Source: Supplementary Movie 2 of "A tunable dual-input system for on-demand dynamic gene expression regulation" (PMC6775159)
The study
The authors put a gene under two drugs. Doxycycline (Doxy) switches on its transcription (Tet-On 3G); trimethoprim (TMP) stabilises the protein through a fused destabilising domain (DD). They test these inputs in computer-run feedback control on a microfluidics/microscopy platform.

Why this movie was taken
It is one of several set-point experiments using different inputs; here the input is TMP. Mouse embryonic stem cells (EF1a-rtTA_TRE3G-DDmCherry) were pre-treated overnight with Doxy and TMP. After a 120 min calibration with both drugs, a relay controller gives TMP medium when measured fluorescence is below the reference and Doxy medium when above. Top left: greyscale view of the cells (imaging mode not stated). Top right: fluorescence, reporting DDmCherry, with printed clock. Middle plot: normalised fluorescence (red) and reference (blue, 50% of the calibration average). Bottom plot: TMP input (black). One image every 60 min, from -120 to 1260 min; no scale bar.

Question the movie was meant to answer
How does DDmCherry fluorescence behave relative to the reference when only protein stability is controlled?

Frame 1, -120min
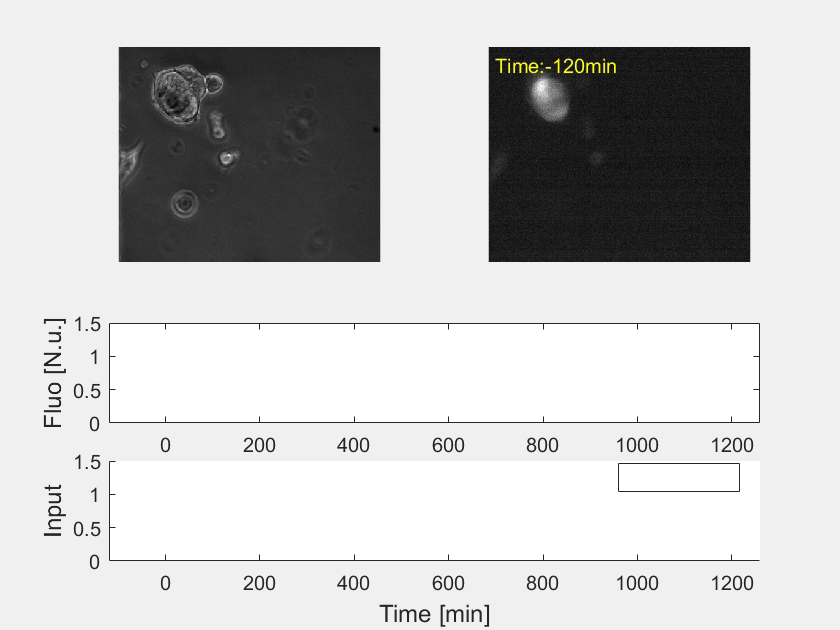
These mouse embryonic stem cells carry a reporter whose level depends on both synthesis and destruction. The EF1a promoter drives rtTA, which binds TRE3G when Doxy is present and switches on DDmCherry transcription. The destabilising domain folds poorly without its ligand, so the proteasome normally clears the fusion protein; TMP binds the domain and lets DDmCherry survive. The level in a cell therefore reflects transcription, translation and mCherry maturation on one side, and degradation plus dilution by growth on the other. The experiment will ask whether switching TMP alone, which mainly changes degradation, can hold the population at half its calibrated level.

At the start of calibration the cells are in the induced, stabilised state expected after a night in both drugs: the compact, dome-like colony, typical of mouse stem cells adhering to one another, is strongly positive for DDmCherry. The signal varies within it, through differences in expression or simply colony thickness. A round cell stuck to its margin and the small cells nearby are only faintly positive, at about a fifth of the colony's signal or less, and the isolated round cell is barely above background; they may be silenced, poorly induced or unhealthy, and some of this weak signal may be autofluorescence. At this stage the measured signal comes mostly from one colony. The plots are still empty, so no control response can be judged yet.

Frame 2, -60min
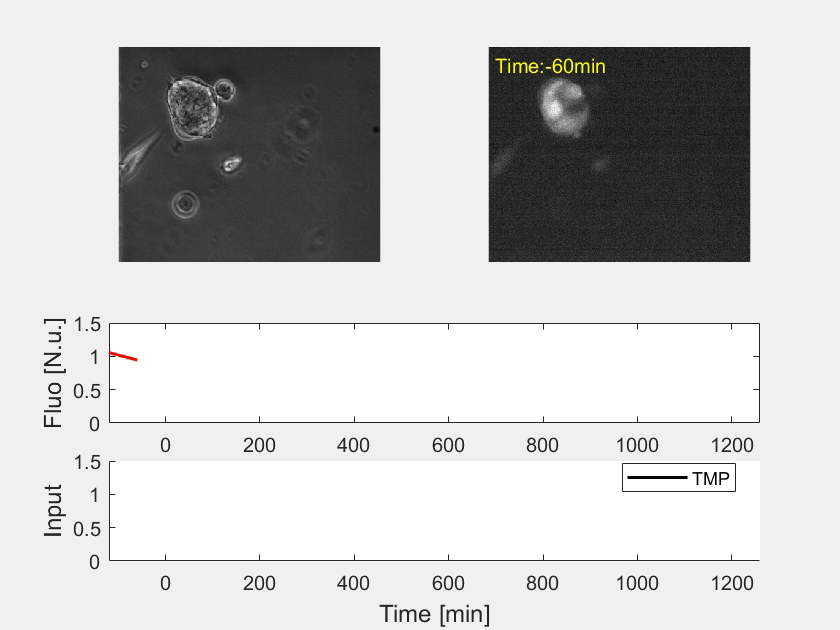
The colony remains close to its induced, stabilised level: with both drugs still present, normalised DDmCherry slips only from about 1.05 to 0.95. Synthesis and loss therefore look roughly balanced, and two hourly points cannot separate a real decline from changes in colony shape, focus or segmentation. Because the calibration average defines 1, values near 1 are expected here.

The colony itself is remodelling. It is broader and rounder, and its reporter is now clearly patchy, with one very bright area beside a dim sector. Transmitted light shows textured cell material across the colony, so low-expressing cells may lie in that sector, though a cavity or cells out of focus could also explain it. One hour probably allows cells to rearrange more easily than to gain or lose this much protein.

Nearby, a faintly positive cell at the edge of the field has stretched into a spindle, evidence of active adhesion and spreading. The small two-lobed cell beside the colony is gone; it may have joined the colony or been washed away.

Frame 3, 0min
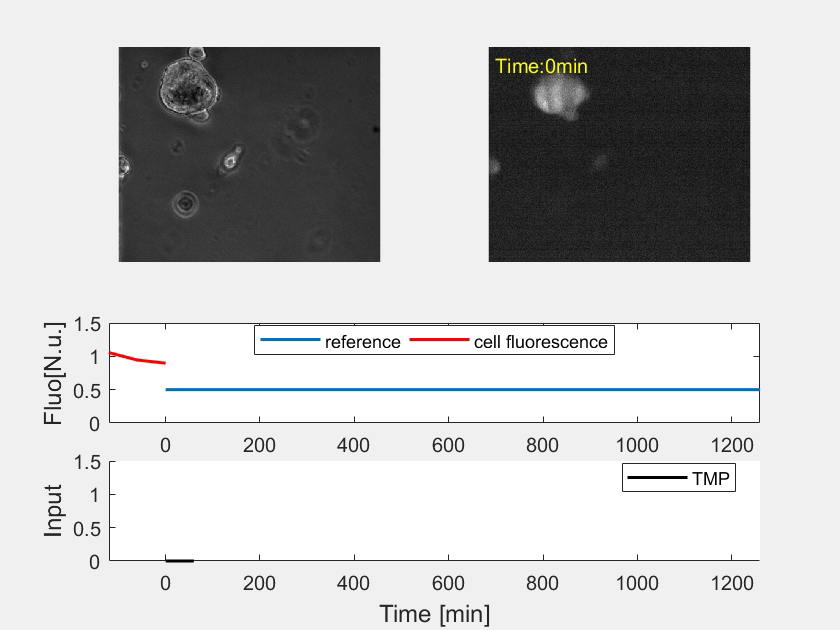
The calibration ends with the colony still well stocked with DDmCherry, so the controller now withdraws TMP. Normalised fluorescence is about 0.9, well above the 0.5 reference, and the input is set to 0 for the coming hour. The slight fall so far happened with both drugs present, so it cannot be a response to TMP loss; growth dilution, bleaching or changing colony geometry could contribute. From here, Doxy should keep transcription on while the unliganded destabilising domain sends DDmCherry to the proteasome.

The colony keeps rearranging: the reporter is more even, and the dim sector has largely filled in. That makes a fixed group of low-expressing cells less likely than shifting cells, thickness or focus. A small positive lobe now bulges from its margin.

The spindle cell at the field edge appears to have retracted into a compact, brighter body, probably because the same reporter is packed into a thicker cell; rounding for division is also possible. The small faint cell has extended a short process.

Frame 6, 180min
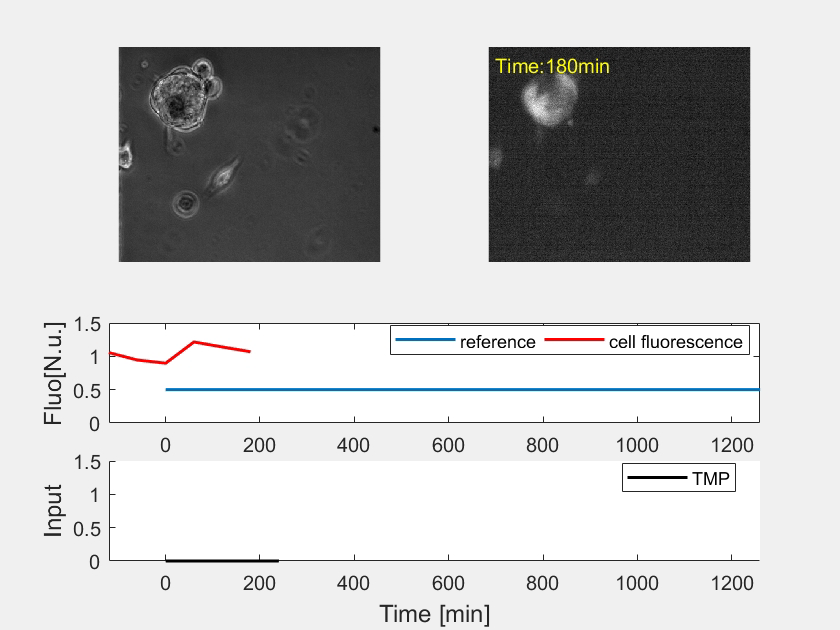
The cells have been in Doxy without TMP for three hours, yet DDmCherry has not dropped toward the reference. Its normalised level rises from about 0.9 to 1.2 in the first hour, then eases to about 1.07, so the relay keeps TMP off. The first-hour jump is unlikely to be new protein: the colony's total reporter above background changes by only a few per cent, while the signal concentrates into a bright crescent and the rest of the colony is dimmer. Rearrangement, and which cells or pixels are counted, explain it better than synthesis, although mCherry maturation and residual TMP may be keeping the total up. By 180 min that total has fallen only about 7% since withdrawal, while the colony has spread over nearly a quarter more area, so the later decline of roughly 6% per hour is at least partly spreading and is not yet clear evidence of degradation.

The dim sector returns and persists, so the evenness at 0 min was transient and weak evidence against low-expressing cells there. The colony has sent out a thin process. A second round body with little reporter has joined the one attached to its margin since calibration; both may be loosely attached or dying cells. The edge cell spread and then compacted again without visibly dividing, favouring motility; the faint cell has become a spindle.

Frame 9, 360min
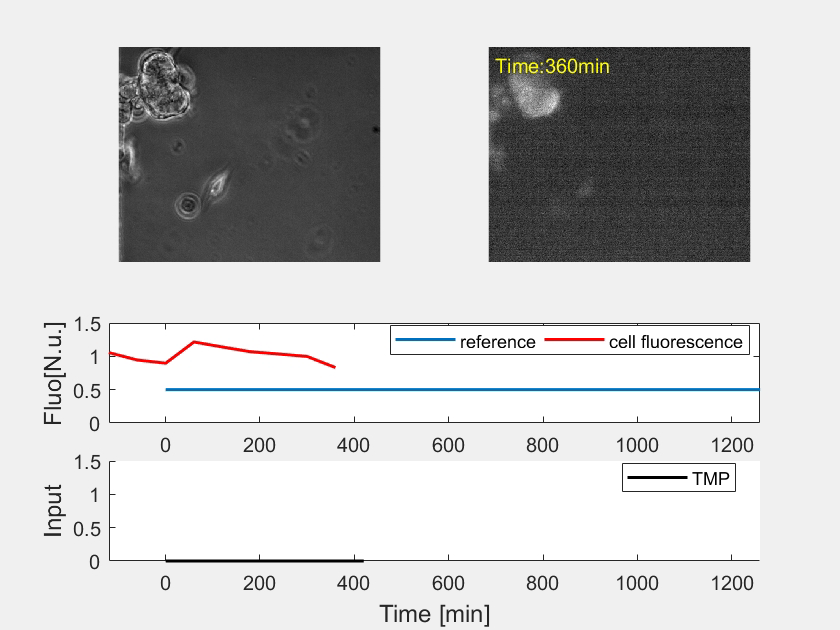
Six hours after TMP withdrawal, the cells are losing DDmCherry, but only slowly. The normalised level slips from about 1.07 to 1.0 over two hours, then to about 0.84 in the last hour, still above the reference, so TMP stays off. A half-life of about 9 h measured from the 60 min peak would be misleading, because the colony's total reporter showed no such peak. Much of the fall is spreading: from 0 to 300 min, while the whole colony is in view, its signal per area drops by about 40% as it covers about 40% more area, but its total drops by only about a fifth. Growth dilution would spread protein without lowering that total, so some net destruction is likely, though bleaching or focus could contribute. Doxy-driven synthesis probably replaces much of what the proteasome removes, and some TMP may linger.

The steeper last step may not be faster degradation. The colony reorganises from a round dome into lobes and begins to cross the edge of the field, while dimmer cells gather on that side, where weak, diffuse signal had appeared an hour earlier. If these are included in the measurement, they would lower the average.

The thin process lengthened, visibly carrying DDmCherry, then disappeared, probably by retraction. The spindle cell stays faintly positive and nears the isolated round cell.

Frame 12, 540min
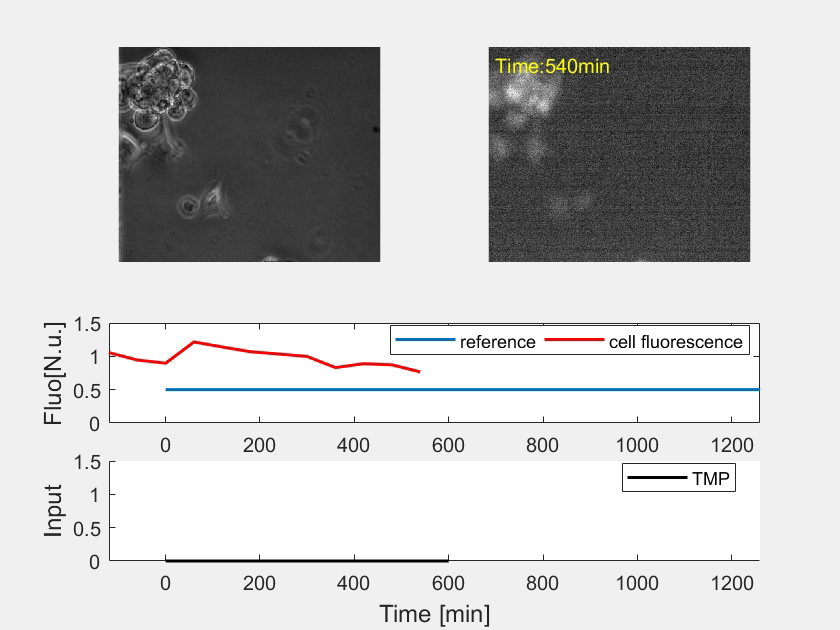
The cells still hold DDmCherry well above the reference after nine hours without TMP, so synthesis probably continues to offset much of its destruction. The normalised level recovers slightly to about 0.9, stays there, then falls to 0.77, and TMP remains off. The partial rebound supports colony geometry or cell sampling, not a burst of degradation, behind the earlier sharp drop. Part of the colony now lies outside the field, so neither the average nor its total can give a clean rate. The reporter that remains in view is less than half as bright per area as at withdrawal, a larger fall than the plotted level shows, which suggests that background or the choice of cells is cushioning the plot. Spreading, growth dilution and proteasomal clearance could all contribute to that dimming.

The colony rounds up again, then loosens within the last hour into a cluster of distinct round cells, each patch still carrying reporter. Weaker cell-cell adhesion, mitotic rounding or stress could cause this. A reporter-positive cell now stretches out beneath it, probably having crawled from the colony or field edge.

The spindle cell, now touching the isolated round cell, lengthens a process, then spreads into a fan, so it remains motile. The isolated round cell stays faintly positive and shows no sign of fading, so part of its signal may be autofluorescence.

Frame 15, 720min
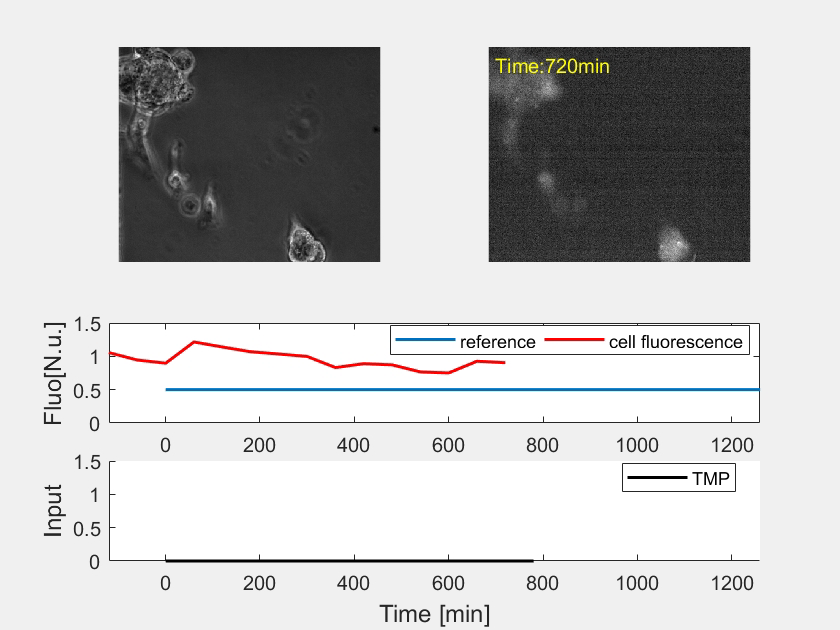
The rise in normalised DDmCherry, from about 0.75 to 0.93 between 600 and 660 min and then 0.91, probably reflects a change in which cells are measured, not renewed stabilisation, since TMP stays off. A strongly positive cell cluster moves in from the field edge over these hours while neighbouring features stay put, so the cells themselves are migrating, and the visible part of the original colony does not brighten meanwhile. Per area, the newcomer carries well over one and a half times the colony's signal, although both have gone 12 h without TMP; higher transcription, slower degradation, greater thickness or less light exposure while outside the imaged field could explain that. Two unlike groups now share the measurement, and a half-life fitted across this jump would mislead.

The original colony has compacted again, so its loosening was transient, and its visible part has about a third of the signal per area that it had at withdrawal, through spreading and slow loss. A long, faintly positive cell extension now runs from it toward the isolated round cell. Beside that cell, a brighter cell appears, possibly the one that had stretched beneath the colony. It rounds up, then sends out a process without visibly dividing, which suggests motility.

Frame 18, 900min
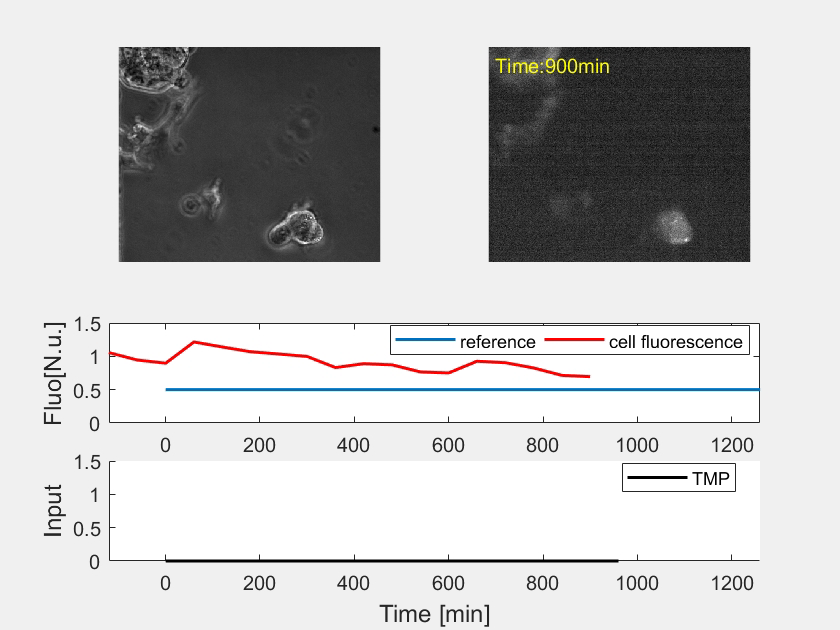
The plotted DDmCherry falls again but still does not reach the reference without TMP: the normalised level drops from 0.91 to 0.72 in two hours, then barely moves, to 0.70. Read alone, this would be a half-life near 8 h, but the cells do not support such fast clearance. The migrating cluster, now wholly in view, keeps nearly the same total reporter from 780 to 900 min and dims by only about a tenth per area. The original colony meanwhile shifts further out of the field, and faint, spread cells make up more of what is seen, so changed sampling explains much of the drop. Continued Doxy-driven synthesis remains the likeliest brake.

The migrating cluster rounds up and remains the brightest group. A body with almost no reporter emerges beside it. A daughter cell should inherit DDmCherry, so this is more likely a low-expressing or dying neighbour than a division product.

The bright motile cell leaves the isolated round cell and probably elongates toward the colony, where it joins a strand of faintly positive cells beneath it, which supports motility.

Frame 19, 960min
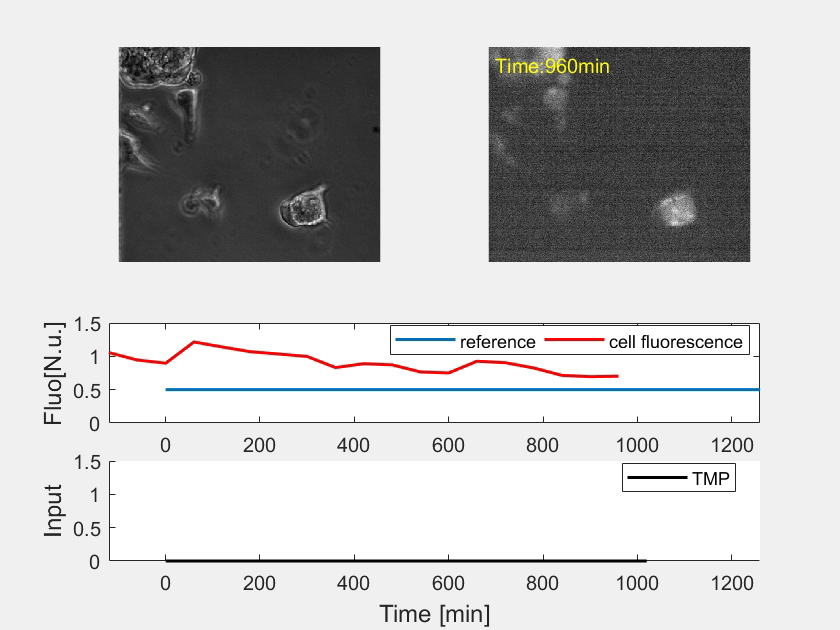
The population has stopped losing measurable DDmCherry: the normalised level stays near 0.70, as it has since 840 min, so the relay keeps TMP off. The migrating cluster gives the better test, because the same cells can be followed: its total reporter is essentially unchanged since 780 min. Doxy-driven synthesis may now be balancing degradation, which would leave a floor above the reference that TMP withdrawal alone cannot get below. Three hours of one cluster do not establish this for all the cells, and its total would also hold if both synthesis and loss were slow.

The migrating cluster changes from round to angular and extends short projections, evidence of renewed adhesion. Its low-expressing neighbour no longer stands apart as a round body and seems to have flattened along the cluster's side, which makes a dying cell less likely. The cluster's apparent brightening is mostly image scaling, not new protein.

The strand beneath the original colony separates into individual cells. One, elongated below the colony, carries most of its reporter in its thicker upper part, probably the cell body, above a thin, dim extension.

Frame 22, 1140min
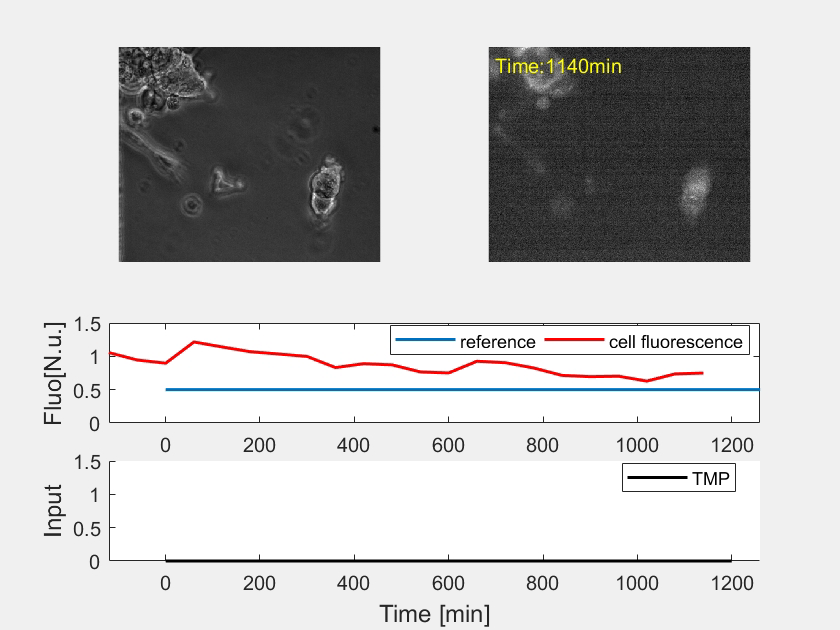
The cells hold DDmCherry above the reference even after 19 h without TMP, which strengthens the case for a floor set by continued Doxy-driven synthesis and incomplete destruction of the unliganded protein. The normalised level dips to about 0.63, then returns to 0.74-0.75, so TMP stays off. The rebound cannot be a response to TMP; it more likely reflects cell sampling or shape, as more of the original colony re-enters view and extends a positive, wedge-shaped front.

The elongated cell below that colony rounds up against its margin within an hour, concentrating its reporter into a bright body, which supports my reading of a thick cell body with a thin extension. The migrating cluster briefly splits into two positive lobes, then packs into an elongated group; this looks like rearrangement, though division cannot be excluded at hourly sampling. The motile cell beside the isolated round cell moves away and becomes triangular, while a faint cell nearer the colony stretches into a long spindle.

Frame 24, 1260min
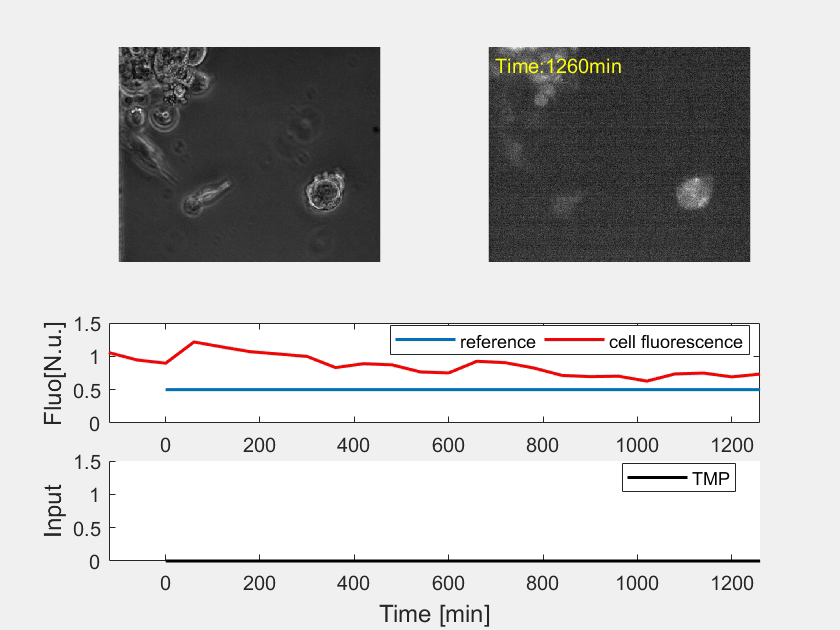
The cells finish 21 h without TMP still above the reference: normalised DDmCherry moves only from 0.75 to 0.70 and back to 0.73. It has stayed near 0.63-0.75 for about seven hours, and over that time the migrating cluster, followed as the same group of cells, loses only about 6% of its total reporter, which supports a floor. At the 11-14 h cell cycle reported for mouse stem cells in serum (PMC6541595), dilution alone would have cut the starting 0.9 to roughly 0.3, so continued Doxy-driven synthesis is likely, unless growth was slow; the cluster itself does not visibly enlarge over these hours. Unsubtracted background may also prop up the plot, because the original colony's signal above background is now about 40% of its value at withdrawal, a deeper fall than the plotted level. Destabilisation alone thus failed to bring the measured level to half. Because TMP was never given back, restabilisation was never tested.

The colony's wedge-shaped front breaks into rounded cells, with a patch of small granular bodies at its margin by the end, suggesting blebbing or death in some cells, though the reporter cannot show this. The bright cluster retracts its projections and rounds into a sphere with small bodies on its surface. The triangular cell lengthens and meets the isolated round cell, forming one faintly positive pair.

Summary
These mouse embryonic stem cells set DDmCherry by balancing Doxy-driven synthesis against loss by degradation and growth dilution; TMP shields the destabilising domain from the proteasome. During calibration (-120 to 0 min) a compact, strongly positive colony dominated, and its normalised level slipped from about 1.05 to 0.9. The relay withdrew TMP at 0 min. The level jumped to about 1.2 at 60 min, but the colony's total reporter hardly changed, so geometry or sampling is the likelier cause. It then fell slowly and unevenly to about 0.75 by 600 min. From 0 to 300 min, with the whole colony in view, its signal per area fell about 40% as it spread, while its total fell only about a fifth. A rise to 0.93 at 660 min came with TMP off as a bright cluster migrated in. From 840 min the level stayed near 0.63-0.75, ending at 0.73, and that cluster, followed as one group, lost only about 6% of its reporter. Continued synthesis probably sets this floor. Meanwhile the original colony loosened, recompacted and partly left the field, while single cells spread, rounded and crawled.

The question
Largely answered for this run. With TMP as the only controlled input, DDmCherry declined toward the 0.5 reference but never reached it; the lowest value was about 0.63 at 1020 min. The 180, 540, 960 and 1260 min frames show fluorescence above the reference with TMP at 0, and the final plots cover the whole run. The relay therefore stayed saturated, and the run was in effect a 21 h TMP washout. The study's companion movies point to ongoing transcription as the obstacle: when both drugs were withdrawn (movie 3) the level fell from about 1.1 to 0.5 in 3 h, and in cells never given TMP (movie 4) Doxy withdrawal brought it below 0.5 within 5 h. Withdrawing Doxy while TMP stayed on (movie 1) also failed to reach 0.5. These are single runs on other cells, and movie 4 used other microscope settings. This movie does not show whether TMP can restore the protein or hold a reachable reference, and few, changing cells and possible unsubtracted background leave the true height of the floor uncertain.

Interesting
1. DDmCherry persists after 21 h without TMP, and one cluster's total is nearly flat from 780 to 1260 min. The unliganded domain may be cleared incompletely, synthesis may match clearance, or some TMP may linger; in rat brain, one week without TMP was not enough to clear a DD-tagged reporter fully (PMC3460874). Persistence is clear; the cause is uncertain. A cycloheximide chase with and without TMP or a proteasome inhibitor, with background subtracted, would separate these.

2. Spread single cells are fainter than compact groups (180, 960 and 1260 min), but a motile cell looked bright when it rounded up (600-660 min), so thickness explains at least part of this. Compactness is not sufficient: the isolated round cell stayed faint and did not fade, which suggests poor expression or autofluorescence. Differentiation and transgene silencing remain possible. A constitutive second fluorophore for normalisation, reporter-free cells, and Nanog or Rex1 staining would test it.

3. A positive cluster migrates as a group, extends projections at 960 min and is rounded with small surface bodies at 1260 min; the colony also loosens twice, with granular bodies late. This could reflect dynamic adhesion, mitotic rounding, or stress and death. The shape changes are clear, their cause is not. Faster imaging with E-cadherin, histone and caspase reporters, in constant-TMP controls, would help.

